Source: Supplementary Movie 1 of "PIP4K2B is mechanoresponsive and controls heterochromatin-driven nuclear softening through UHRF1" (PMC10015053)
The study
The authors use hTERT-RPE1 human epithelial cells to study the lipid kinase PIP4K2B and the chromatin regulator UHRF1 in nuclear and cell mechanics, by silencing or re-expressing them.

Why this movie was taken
It is a cell spreading assay. Cells were trypsinised, put in suspension in Ringer buffer and seeded on fibronectin-coated glass directly on the microscope stage, then filmed in transmitted light (DIC, 63x oil objective). There is no fluorescent marker. Representative cells are listed for four conditions: sh-Control (empty vector), sh-PIP4K2B, sh-UHRF1, and sh-PIP4K2B with UHRF1 overexpression. The frames seen show one field at a time; the frame count suggests the conditions are played one after another, probably in that order, with the clock restarting each time, but this is not confirmed. The clock is in min, printed as 0 in the first frame and 29 in the last. The methods give one frame every 2 min, though the clock suggests a shorter step. Scale bar 50 µm.

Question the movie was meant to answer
How do cells change in shape and area after landing on fibronectin, and does this differ between the conditions?

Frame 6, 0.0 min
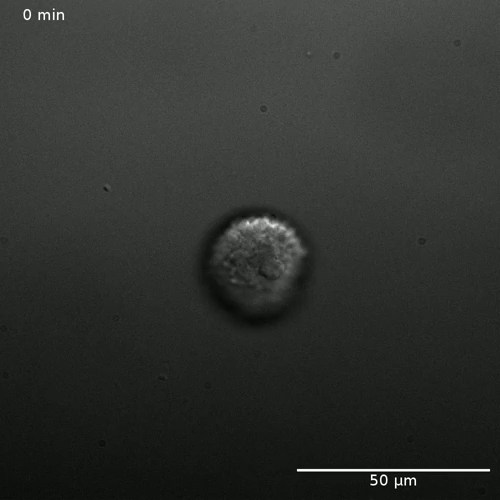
An RPE1 epithelial cell stripped of its old adhesions has reached fibronectin and is still held round by its own contractile cortex. A title card names it sh-Ctrl, so it sets the baseline. Trypsin cut its old attachments, and in suspension the actomyosin layer under the membrane pulls a cell toward a sphere, with spare membrane stored in folds, microvilli and small blebs. The frame fits this: the cell is nearly circular, about 25 µm across, with a rough, knobbly surface and no thin lamella beyond the body. A dark rim where the light meets its steep sides indicates that it still stands tall. The small rounded body near its centre could be a nucleolus or a vesicle; without a label I cannot tell. The clock starts with filming, so the exact moment of landing is unknown.

From other work, integrins such as α5β1 bind fibronectin, cluster and signal through FAK, Src and Rac, so that Arp2/3-driven actin pushes the edge outward while the folds unfurl to supply membrane. Adhesions and myosin later restrain and shape that spread.

The experiment asks whether losing PIP4K2B, which consumes PI5P to make PI(4,5)P2, or UHRF1, which helps maintain DNA methylation and heterochromatin, changes this response, linking nuclear state to cell mechanics.

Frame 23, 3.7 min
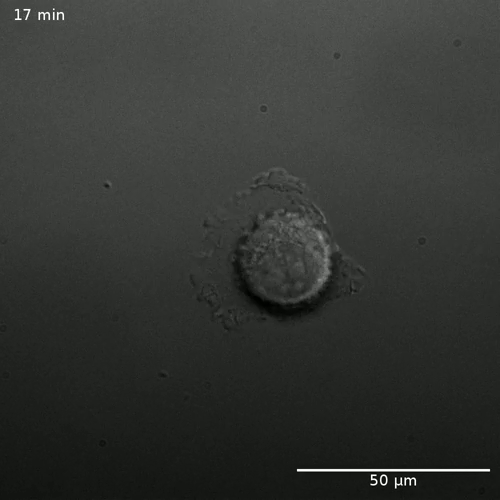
By 17 min on the movie's clock, the control cell has turned contact with fibronectin into active spreading, laying a thin sheet, probably rich in actin, around a body that still stands tall. It begins on one side: rounded blebs bulge out by 2 min and persist to about 8 min. Pressure from the contractile cortex probably drives them where membrane detaches from cortex. By 9 min irregular ruffles replace them and appear at other sites, and by 11 to 14 min a lamella joins these around most of the cell. This order suggests a switch from pressure-driven blebbing to Rac- and Arp2/3-driven protrusion as integrins engage, though neither is labelled; spreading fibroblasts also bleb before they protrude continuously [PMC2581916].

The footprint now spans roughly 45 µm, against about 25 µm at the start. The body widens to about 28 µm at 11 to 14 min, then draws in to about 24 µm by 17 min while the sheet keeps its ground, so spreading is mostly thin lamella so far and the body may have contracted on top of it. The folded rim suggests that protrusions lift where adhesion is weak. The body sits off-centre, perhaps pulled by uneven adhesion and myosin tension.

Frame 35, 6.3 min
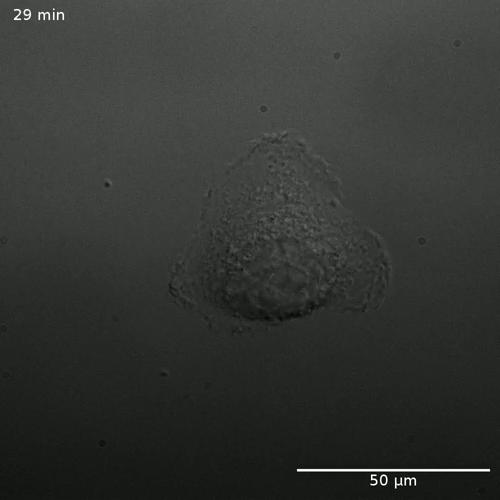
The control cell now lowers its dome and moves its contents into the sheet it built first, so spreading has passed from thin lamella to the whole body. From 17 to 21 min the ruffling lamella still gains ground at its two side corners, widening from about 46 to 54 µm around a steep body that broadens again to about 27 µm. By 23 min the lamella has also pushed out into a point, and granules, probably vesicles and mitochondria, begin to leave the body and fill the sheet behind it. From 25 to 29 min a second lobe broadens at one flank while the body's dark, steep rim fades. The glass stays in focus meanwhile, so the fading and the outward spread of granules together support real flattening.

The footprint reaches about 58 by 52 µm, roughly 2,000 µm² and half as large again as at 17 min. It is roughly triangular, with the edge beside the body barely advancing. Stronger adhesion at the corners, with actomyosin tension between them, probably gives this shape. The smoother oval in the body is probably the nucleus; flattening likely presses on it, which would link spreading to the nuclear mechanics under study.

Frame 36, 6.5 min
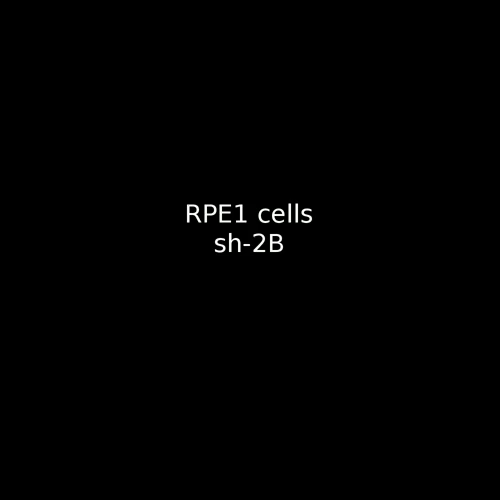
The movie now leaves the control cell and turns to RPE1 cells silenced for PIP4K2B, named on a title card as sh-2B. No cell is visible, so nothing more can be said about spreading here. The control baseline is a footprint of about 58 by 52 µm at 29 min, with blebs first, then lamella, then flattening of the body.

From other work, losing PIP4K2B should raise PI5P, which can bind UHRF1 and alter its choice between unmodified and H3K9-methylated histone tails [PMC6539119]. PI5P also has ties to actin remodelling outside the nucleus [PMC6539119]. Most PI(4,5)P2 comes from type I kinases, so a general shortage for talin and actin regulators is less likely, though local pools could matter. If silencing weakens cortical tension, the next cell might flatten sooner; if it weakens adhesion or protrusion, it might stay round longer. One cell per condition can illustrate a difference but not establish it.

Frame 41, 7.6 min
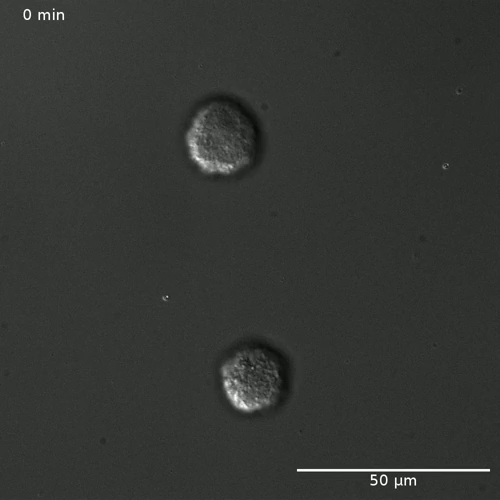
Two PIP4K2B-silenced cells lie on fibronectin and are still rounded by their cortex, so losing the kinase has not stopped them from pulling into near-spheres after detachment. Both have a knobbly surface, probably folds and small blebs holding spare membrane, and a steep dark rim, with no lamella yet. The clock restarts at 0, which confirms that each condition is timed separately, from the start of filming rather than from landing.

These cells measure about 18 to 20 and 16 to 17 µm across, against about 25 µm for the control at its own 0 min. That could reflect lower volume, cell-cycle stage, focal plane or a control cell that had already begun to settle; three cells cannot tie it to silencing. Because of it, growth relative to starting footprint will be a fairer comparison than final area alone. The two cells lie about 60 µm apart without touching, so each should initially spread without a neighbour restraining its edge.

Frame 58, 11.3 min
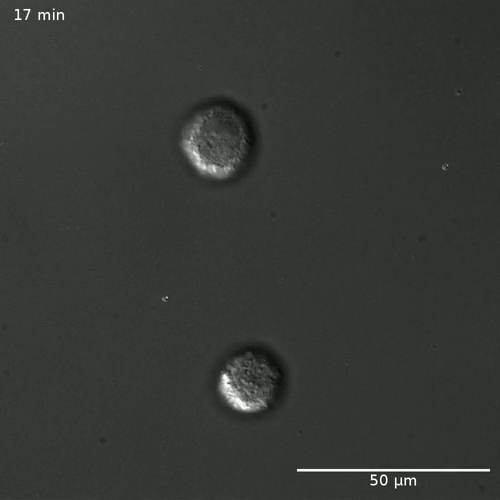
The two PIP4K2B-silenced cells stay in the rounded, pre-spreading state for the whole 17 min, when the control had already gone through blebs and ruffles to a lamella about 45 µm across. Their footprints remain about 18 to 20 and 16 to 17 µm wide, so growth relative to the start is close to zero, and starting size cannot explain the difference. The steep rim and rough surface persist, so the cortex still holds each cell tall and its membrane folds have not opened out.

Of the two outcomes raised earlier, this favours weaker adhesion or protrusion over early flattening through a slack cortex. The large early blebs are missing too, so the block or delay probably comes before lamella growth, perhaps at integrin engagement, Rac activation or cortical remodelling. Both cells drift only about 1 to 1.5 µm over the glass, so something holds them loosely in place, but resting by gravity would look the same as weak adhesion. Poor health after trypsin or patchy fibronectin also remains possible.

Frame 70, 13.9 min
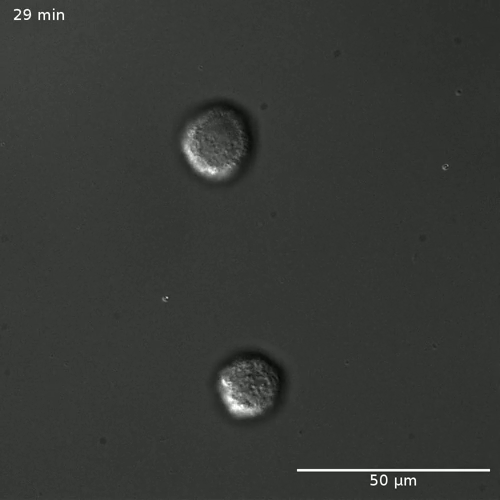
The PIP4K2B-silenced cells finish the 29 min still unspread, so any delay outlasts the window in which the control more than doubled its width. Their footprints remain about 18 to 21 and 16 µm across, with steep rims and no blebbing phase, lamella or granules moving outward.

The cells are not entirely still: fine surface folds shift from frame to frame. The lower cell pushes out a small corner at 20 to 22 min, rounds again and turns angular once more by 27 to 29 min, and the upper cell raises a brief corner at about 26 min that is gone by 29 min. None of these adds area. This suggests that the cortex still remodels but does not turn those movements into advancing, anchored edge. The persistent shape also argues against gross swelling or lysis. Poor health or patchy fibronectin is not excluded, although another PIP4K2B-silenced cell filmed in the same study also stays unspread.

If silencing causes this, a UHRF1 or chromatin effect probably acted before landing, because half an hour leaves little time for new gene expression to reshape adhesion or cortex. Restoring UHRF1 in PIP4K2B-silenced cells would test that route.

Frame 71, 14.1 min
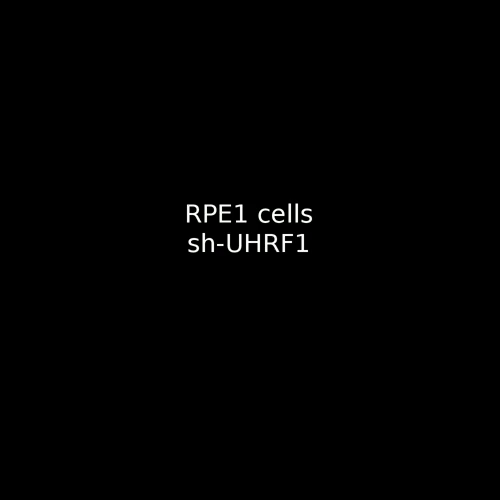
The movie now turns to RPE1 cells silenced for UHRF1, named on a title card, so no cell is visible and nothing new can be said about spreading.

This condition asks whether losing the chromatin regulator alone can hold cells in the rounded state seen after PIP4K2B silencing. From other work, UHRF1 binds hemimethylated DNA and H3K9-methylated histone tails and recruits DNMT1, so losing it over several divisions can erode DNA methylation and heterochromatin. That could soften the nucleus or change expression of adhesion and cortical genes before the cells are detached.

If these cells also stay round, UHRF1 could act downstream of PIP4K2B, although two separate routes could give the same shape. If they spread like the control, the kinase more likely acts through another route, such as local phosphoinositides at the membrane.

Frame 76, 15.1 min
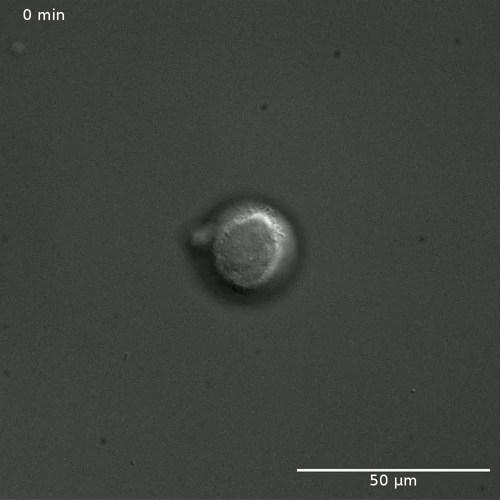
A UHRF1-silenced cell lies on fibronectin and is still held round by its cortex, so losing UHRF1, like losing PIP4K2B, leaves the cell able to round up after trypsin. The body is about 22 to 24 µm across, closer to the control at 0 min than to the smaller PIP4K2B-silenced cells. Starting size should therefore confound this comparison less.

A sharp, finely textured disc about 17 µm wide lies beneath a blurred, wider dome. Marks on the glass are in focus, so this disc is probably the lower surface settling near the glass, with the sides overhanging it, although the nucleus could contribute to its outline. Such closeness would not prove that integrins have engaged.

One small knob, about 6 to 7 µm long, projects from the flank. Because it is blurred while the glass is sharp, it sits above the glass, probably as a bleb or leftover membrane from detachment rather than as an anchored protrusion. No lamella is present yet, so whether the cell can spread remains open.

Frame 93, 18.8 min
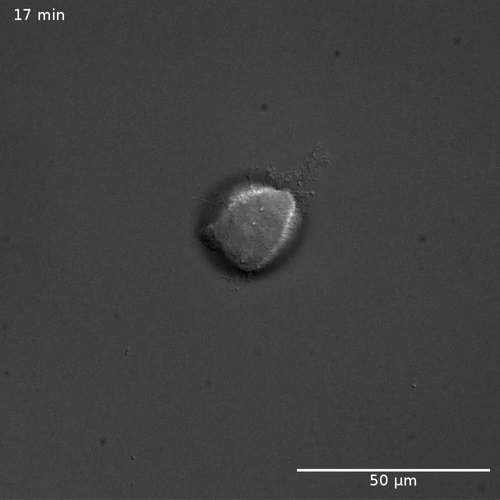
The UHRF1-silenced cell settles onto the fibronectin and reaches out, but does not turn its contacts into a lamella. By 2 to 3 min on the movie's clock fine processes fringe several sides of the body, and by 6 min a branched tuft extends on one side; it thickens until 14 min and ends about 15 µm from the edge. These are probably filopodia, built from bundled actin. The body moves about 5 µm toward that side, but mostly in the first 4 min, before the tuft is long, so rolling or settling onto the glass may carry it rather than pull by the tuft. That direction makes retraction fibres less likely. The flank knob also comes down into focus with the glass at about 3 min.

The body stays steep and about 22 µm across, while the control had a 45 µm footprint by now. The sharp lower disc widens from 17 to roughly 21 µm, mostly by 6 min, with the glass in constant focus, so the cell is probably lowering onto it. Its outline then becomes angular, with a corner near the tuft, suggesting local anchorage under cortical tension. So sensing and some attachment may persist, while sheet-forming protrusion lags, perhaps through low Rac–Arp2/3 activity or a stiff cortex. Weak Rho-kinase-driven contraction is another option, since blocking it makes early-spreading fibroblasts swap blebs for filopodia [PMC2581916]. The two PIP4K2B-silenced cells in this movie showed no such tuft.

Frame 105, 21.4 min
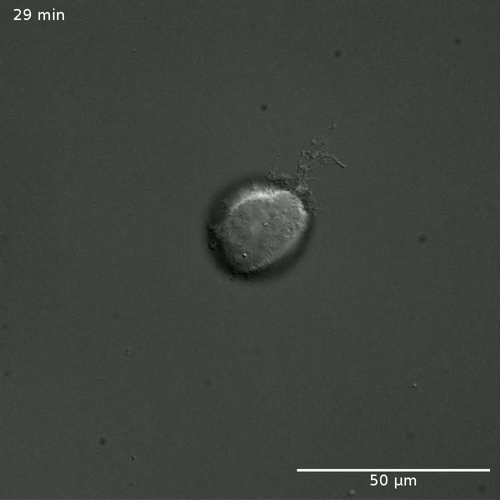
The UHRF1-silenced cell ends its 29 min still unspread, concentrating its thin protrusions on one side instead of opening a lamella. Fine processes on the other flanks mostly fade, while the tuft keeps rearranging its branches and faintly reaches about 20 µm from the edge. The body creeps about 2 µm, only partly toward the tuft, and the trailing knob draws in. This is compatible with a few anchored filopodia pulling on the cell, but does not show it; membrane tethers or weak adhesion beneath the body could contribute.

The corner beside the tuft sharpens between 23 and 27 min, then rounds again by 29 min, as if tension built there and was released or redistributed. The sharp lower face reaches about 24 by 22 µm, a small gain beside the control's 58 by 52 µm.

Failure to spread after either silencing fits UHRF1 acting downstream of PIP4K2B. The tuft does not clearly separate the two states: another PIP4K2B-silenced cell filmed in the same study also turns angular and puts out tufts of fine processes at its corners without spreading. Restoring UHRF1 in PIP4K2B-silenced cells is the stronger test.

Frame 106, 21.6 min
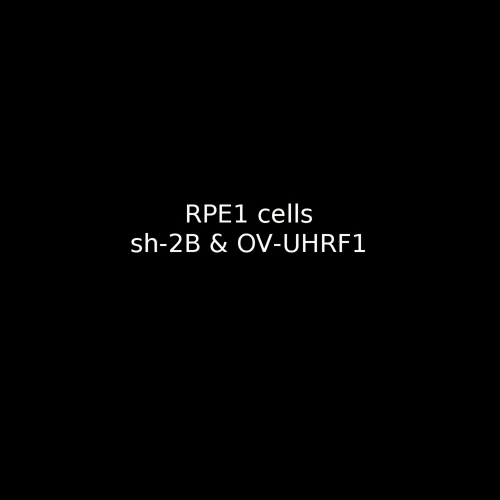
The movie now turns to RPE1 cells silenced for PIP4K2B and overexpressing UHRF1, named on a title card, so no cell is visible and nothing new can be said about spreading. All four listed conditions are now named by cards, beginning with sh-Control.

Here the kinase should still be depleted while UHRF1 is supplied in excess. If these cells build a lamella and flatten, UHRF1 can compensate for the lost kinase, as expected if it acts downstream, although excess UHRF1 could also boost spreading by a parallel route. A rescue would make general damage from kinase silencing less likely too. If they stay round, the kinase may have a separate role in adhesion or the cortex, or the added UHRF1 may not function without it. A partial result, such as filopodia or ruffles without flattening, would show which step recovers.

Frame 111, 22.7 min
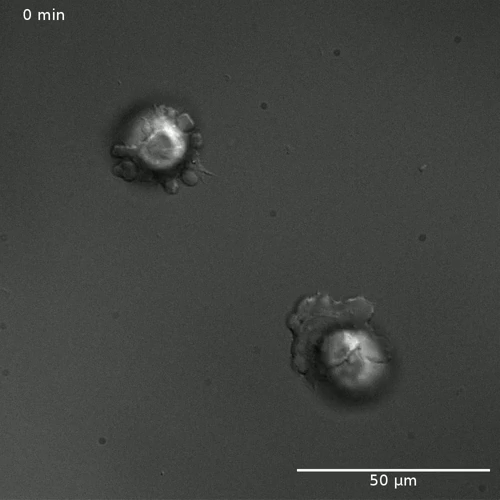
At 0 min on the restarted clock, both PIP4K2B-silenced cells overexpressing UHRF1 are already protruding, a step neither silenced line took beyond filopodia. The upper cell is in a blebbing state: rounded bulges about 4 µm across ring its tall body, with a few fine spikes, probably filopodia or retraction fibres. The lower cell has gone further, holding a ruffled lamella that reaches about 9 to 10 µm from one flank while its roughly 19 µm body stays domed. These states resemble the control's blebs at 2 to 8 min and its later one-sided lamella, so added UHRF1 may restore the cortical and actin steps that PIP4K2B loss seemed to block.

A lamella this size takes time to build, so these cells had probably been on the glass for some minutes before filming began. Because of that possible head start, their further growth is the fairer test of rescue.

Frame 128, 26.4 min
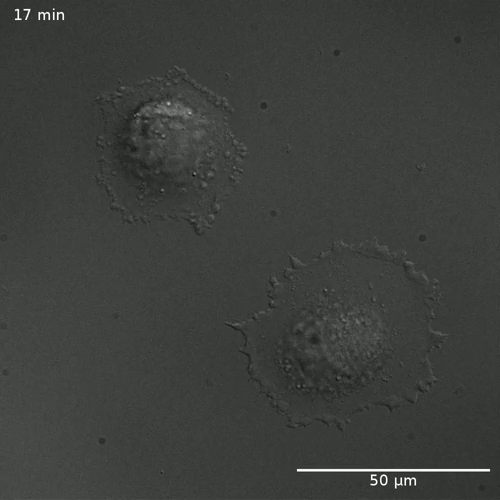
Both PIP4K2B-silenced cells overexpressing UHRF1 complete the sequence the silenced cells could not: anchored protrusion all round, then flattening of the body. In the upper cell, blebs give way to a spiky fringe by 3 min and a continuous thin lamella by 8 min. The lower cell replaces its one-sided ruffle with an encircling sheet by 2 to 3 min. Both edges advance fastest before 6 min, probably by Arp2/3-driven actin growth on engaged integrins, then slow sharply: the lower cell already covers about 1,750 µm² at 6 min and only 2,000 µm² at 17 min.

As the edges slow, the bodies lower: the lower cell by 6 min, the upper mainly after 11 min, with granules entering the sheet. A round dark pit, perhaps a vacuole, becomes visible in the lower cell's body at about 8 min and persists. Small ruffles or blebs then bead the rims, and arcs between points suggest tension across anchored sites.

At 17 min the footprints are about 39 by 43 and 57 by 49 µm, against roughly 45 µm for the still-domed control. A head start could explain why these cells lead the control on the clock, but not the contrast with the silenced cells, which gained almost nothing in 29 min. This supports UHRF1 acting downstream, though a parallel boost remains possible. It also makes lasting damage from kinase silencing less likely.

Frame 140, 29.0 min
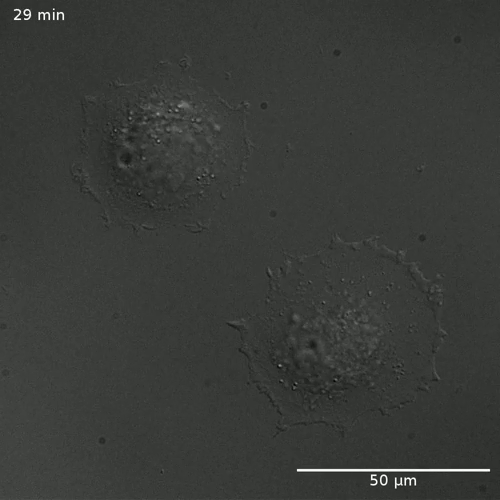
Both PIP4K2B-silenced cells overexpressing UHRF1 now shift from advancing their edges to settling their bodies. The lower cell has essentially reached its plateau: its area grows by only about 5%, to 2,100 µm², its footprint stays near 57 by 52 µm, its corners hold, and granules scatter further into the sheet. Protrusion is probably balanced by adhesion and actomyosin tension, with smoother arcs between fixed points.

The upper cell, which lagged, still gains ground, from about 39 by 43 to 47 by 46 µm and about 20% in area, largely on one flank. Its dome loses its steep rim by about 23 min and broadens to roughly 30 µm. The beads along its edge shrink as the sheet thins, perhaps because spreading uses up spare membrane. A round pit sharpens in its body from about 22 min, like the one already present in the lower cell; each is probably a vacuole or large endosome.

The lower cell ends close to the control's 58 by 52 µm, so added UHRF1 restores spreading here, consistent with action downstream of PIP4K2B. Without UHRF1 overexpression in control cells, a parallel boost cannot be excluded, and two cells only illustrate the rescue.

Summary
A detached RPE1 cell is rounded by its actomyosin cortex. It spreads when integrins grip fibronectin, actin pushes the edge outward and stored membrane unfolds; this machinery is known from other work and is unlabelled here. Times are on each clip's own clock, which starts with filming, not landing. The first cell, named sh-Ctrl on a title card, blebs at 2 to 8 min, ruffles from 9 min and has a lamella around most of its still-tall body by 11 to 14 min. From 23 min its body flattens and granules enter the sheet. Both PIP4K2B-silenced cells stay round for 29 min, with only small surface movements. The UHRF1-silenced cell settles, shifts about 5 µm early on and extends a filopodium-like tuft from 6 min, but opens no lamella. Both PIP4K2B-silenced cells overexpressing UHRF1 are already protruding at 0 min, have encircling sheets by 3 to 8 min, then flatten. UHRF1 supply may therefore govern a state, probably set before landing, that permits spreading.

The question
The movie answers this partly. The change in shape is clear: the control grows from about 25 µm to 58 by 52 µm (about 2,000 µm²), and the rescue cells reach 47 by 46 and 57 by 52 µm (about 1,600 and 2,100 µm²) by 29 min. The PIP4K2B-silenced cells stay near 16 to 21 µm with no gain in area, and the UHRF1-silenced cell ends near 24 by 22 µm without its tuft. The 0 and 29 min frames of each clip show this; the 11 to 17 min frames show the early divergence. In the same study's second spreading movie another control cell spreads and another PIP4K2B-silenced cell does not. Still, only one or two cells represent each condition and landing times are unknown, so the difference is illustrated rather than established. The clock itself is uncertain: it advances 1 min per frame, whereas the methods and the second movie use 2 min, so real durations may be twice those printed. UHRF1 acting downstream of PIP4K2B fits, but a parallel boost is not excluded.

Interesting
First, fine processes can form without a sheet. The UHRF1-silenced cell makes a one-sided tuft that the two PIP4K2B-silenced cells here lack, but the PIP4K2B-silenced cell in the second movie also makes tufts at its corners and turns angular, so this is probably variation between cells rather than a difference between genes. Filopodia and local attachment may survive in both while Rac- and Arp2/3-driven sheets fail; a change in Rho-kinase-driven blebbing could also favour filopodia [PMC2581916]. I am fairly sure of the observation, unsure of the cause. Actin and paxillin imaging, a Rac sensor and many cells would test it.

Second, edge advance and body flattening are separate steps: this control's lamella precedes flattening by roughly 10 min on its clock, the two rescue cells flatten at different times, and a control in the second movie keeps a tall dome for more than 40 min inside a broad lamella. Flattening may await stronger adhesion or a softer cortex or nucleus. I am confident of the order, unsure of the cause. Side-view imaging of a labelled nucleus, with myosin inhibition, would help.

Third, both rescue cells show a round pit in the body, from about 8 min in the lower and about 22 min in the upper. It could be an enlarged endosome or macropinosome, perhaps reflecting altered phosphoinositides, or a nucleolus. Round inclusions also appear in the second movie's control and PIP4K2B-silenced cells, so it is probably not specific to rescue. Confidence is low; dextran uptake, endosome and nucleolar markers across all conditions would decide.

